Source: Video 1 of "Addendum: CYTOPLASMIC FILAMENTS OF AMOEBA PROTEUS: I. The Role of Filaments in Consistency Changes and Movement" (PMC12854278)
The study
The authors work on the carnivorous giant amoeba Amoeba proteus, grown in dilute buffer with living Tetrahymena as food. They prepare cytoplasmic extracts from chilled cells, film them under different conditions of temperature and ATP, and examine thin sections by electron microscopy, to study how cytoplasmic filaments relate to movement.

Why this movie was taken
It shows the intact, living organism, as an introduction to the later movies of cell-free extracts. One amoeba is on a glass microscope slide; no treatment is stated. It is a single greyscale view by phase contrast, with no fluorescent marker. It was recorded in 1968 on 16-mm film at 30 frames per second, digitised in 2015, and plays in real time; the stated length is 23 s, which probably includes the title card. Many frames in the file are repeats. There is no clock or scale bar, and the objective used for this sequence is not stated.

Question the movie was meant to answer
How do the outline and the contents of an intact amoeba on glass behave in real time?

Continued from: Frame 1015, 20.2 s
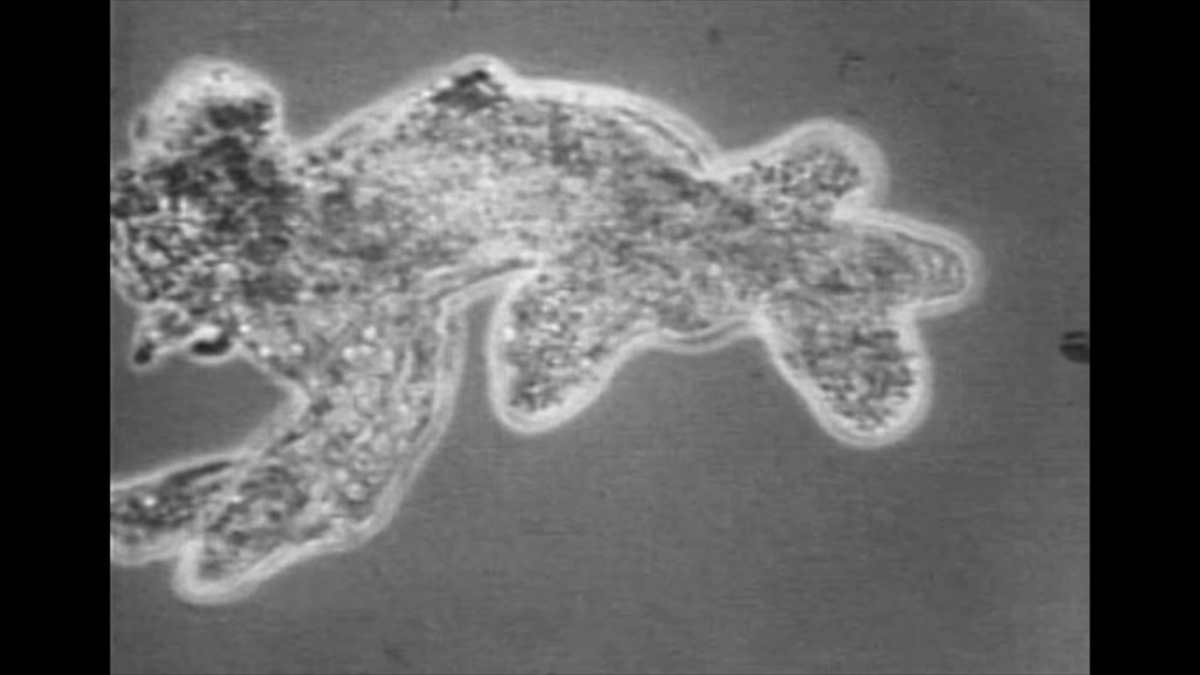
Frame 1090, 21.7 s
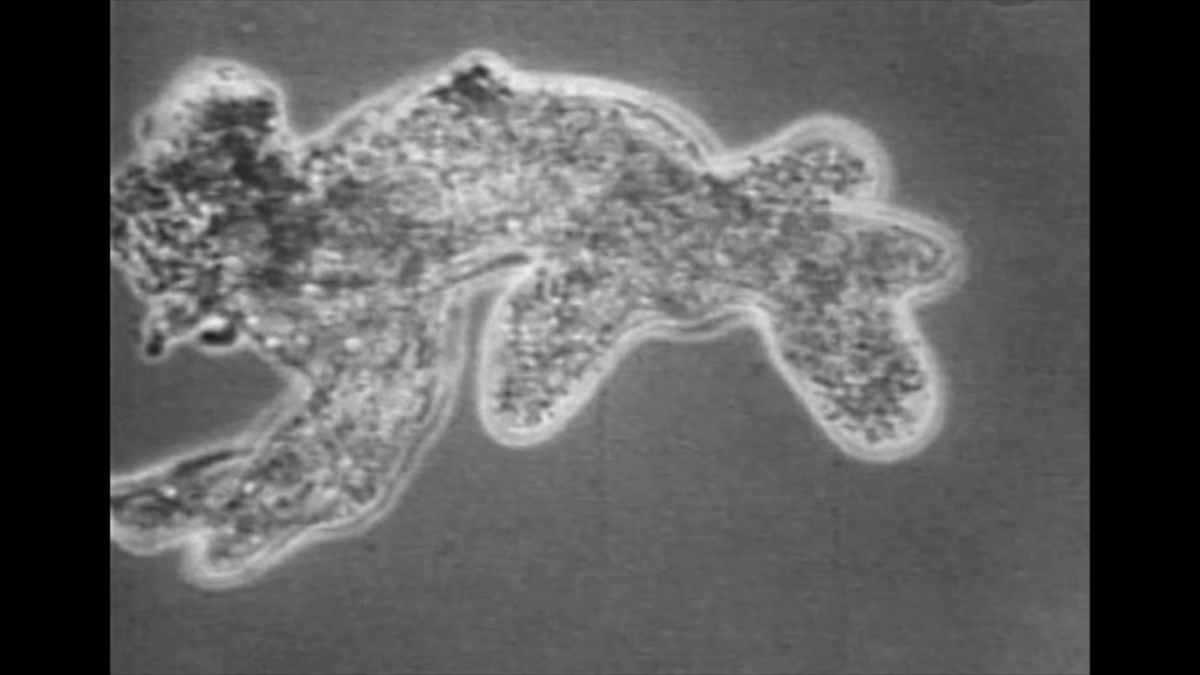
The amoeba keeps turning away from its old direction: the former front is now a steady donor of cytoplasm, and the two lobes on the inner-bend side are still receiving it. The old tip withdraws another 7 µm or so in 1.5 s and tapers, with no rebound. The neighbouring lobe advances by about 6–7 µm over the glass and the inner-bend lobe by about 5 µm; both lengthen more than that, because the margin between them retreats by another 4–5 µm. Both grow smoothly and stay filled with organelles, while the opposite shoulder gains only about 2 µm, no more than the cortex beside it moves.

A forward stream is strengthening from the rear: dark, coarse contents move out of the knob at up to about 10 µm/s, the mid-body granules run forward at 6–8 µm/s with texture streaked along its axis, and organelles enter the lobe behind the old tip at about 13 µm/s. The bent arm shortens by about 2 µm, while its whole length is carried a further 6–8 µm with the rear of the cell. Bright granules at its junction travel with the margin beside them, so they probably lie in gelled cytoplasm. Rear contraction driving endoplasm into yielding fronts remains a good fit, but local pulling is not excluded.

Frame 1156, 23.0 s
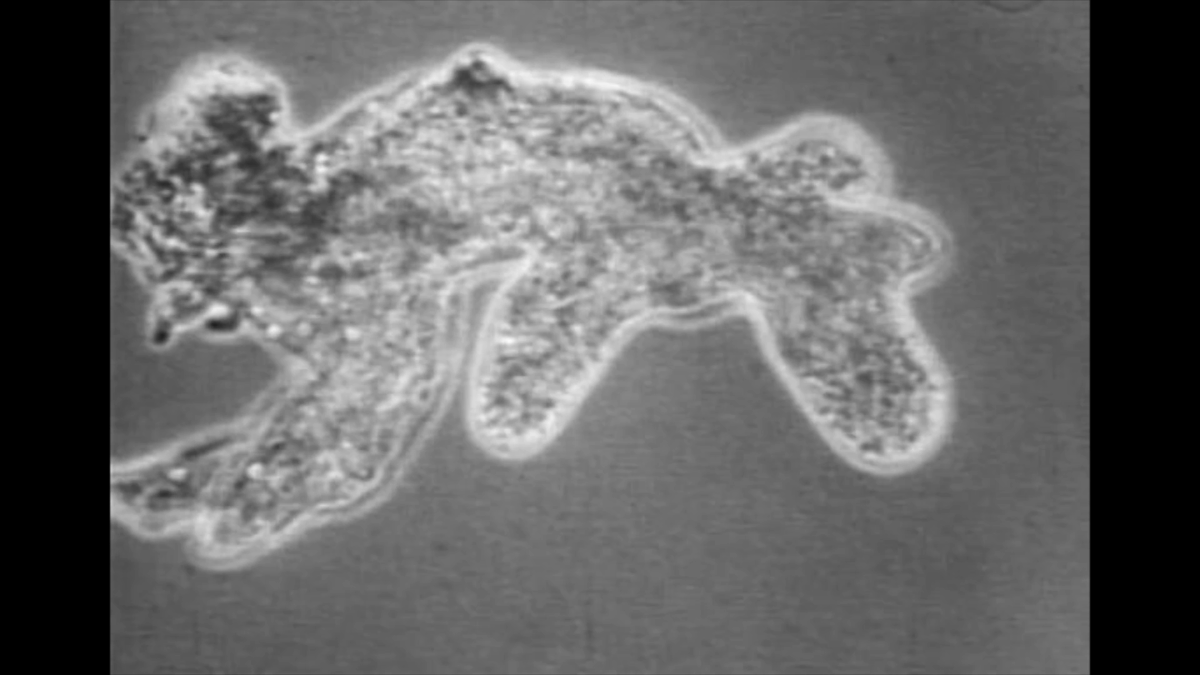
The amoeba continues to rebuild its leading end by feeding the two inner-bend lobes, with no sign yet that one is winning. Each lobe advances by about 4–5 µm over the glass in 1.3 s, and lengthens by about twice that because the margin behind it retreats by 5–6 µm; organelles keep pace with the tips. The old tip loses another 4 µm or so, while the opposite shoulder remains nearly stalled. Two lobes side by side growing at similar rates suggests that they share one pressurised endoplasm and have similarly yielding fronts.

The rear still contributes: dark, coarse contents spread from the rear knob into the mid-body, where granules stream forward at about 5–8 µm/s. The bent arm is carried another 7–8 µm with the rear of the cell, while shortening by only about 2 µm. Bright granules at the arm's junction keep their positions relative to one another and to the inner margin, which supports gelled ectoplasm moving as one piece there. The cell is therefore both growing new lobes and dragging its gelled rear sideways across the glass, fastest around the base of the bent arm. Over the sequence it has redirected its movement without changing its basic pattern of retraction, streaming and extension; whether pushing or pulling drives it stays unresolved.

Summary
Amoeba proteus moves by redistributing its own cytoplasm: fluid endoplasm flows past gelled ectoplasm and fills whichever pseudopods yield. After title and caption cards, the cell appears by 9.6 s with several joined pseudopods. By 12.3 s its longest arm had advanced at 5–6 µm/s, fed by a stream of roughly 15–25 µm/s, while the rear knob sank. That stream then faded; the tip stalled at 14.6 s while lobes swelled on both flanks, a clear margin bulging before organelles filled it. By 17.7 s the old tip was withdrawing and its granules ran backward. From 19.1 to 23.0 s two lobes on the inner-bend side lengthened while the opposite shoulder nearly stalled. The old tip withdrew by about 30 µm. The bent arm shortened by about 17 µm, mostly before 17.7 s; afterwards it was mainly carried along as the rear of the cell shifted 20–25 µm away from the growing lobes. Old tip, bent arm and rear knob probably all supplied the new lobes, so the cell redirected its movement without stopping. Contraction-driven pressure escaping through weaker cortex fits this well, and other work treats A. proteus as pressure-driven [PMC9986612], but local pulling in each lobe remains possible here.

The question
The movie answers this largely. The outline changes continuously over seconds, with some pseudopods extending while others retract, and the leading front is replaced within about 5 s (compare 12.3, 15.4, 19.1 and 23.0 s). The contents stream: granules in the leading arm outran its tip three- to fourfold at first, slowed as the tip stalled, and reversed as it withdrew. Beside these streams, granules along the upper margin and in the bent arm barely moved at first, or later moved together with the cortex, as gelled ectoplasm should. Late in the sequence dark contents of the rear knob flowed forward at up to about 10 µm/s, and organelles entered the lobe behind the old tip at about 13 µm/s or more. Speeds are local estimates, because dense granules can rarely be followed one by one. Filaments, consistency and the source of force are not shown.

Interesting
Flow faltered before the outline did: the stream into the leading arm fell from about 15 to below 10 µm/s near 13 s, the tip stalled at 14.6 s, and then it became a donor while its flank lobes grew. Its cortex may have stiffened or contracted, diverting the flow. I am sure of the order and the reversal, but not the cause. Imaging labelled actin and myosin while applying local suction to tip or flank would test this.

From about 17.5 s the bent arm and its base moved 20–25 µm across the glass but the far margin only about 8–11 µm, so the cell swung and shortened across its width. Small specks in the medium shifted far less. I am sure of the movement; whether rear cortex contracted, or growing lobes pushed a loosely attached cell backward, is open. Interference-reflection imaging of contacts with the glass during such a turn would separate these.

Margins that are not extending, including the bent arm, the stretch between the new lobes and the old tip, show double contours at 23.0 s; the growing lobes do so much less. Membrane may be folding or separating from granular cortex as volume leaves; wrinkled membrane is known in the rear of this species [PMC9986612]. Confidence is low, because focus and phase fringes could produce this. A membrane dye with a cortical actin marker, imaged confocally, would decide.

The rear knob keeps darker, coarser contents than the new lobes, despite some forward spread. Large organelles may be retained by gelled rear cytoplasm, or that region may simply be thicker. Confidence is moderate for the difference and low for retention. Tracking labelled vacuoles and injected beads of several sizes would test it.

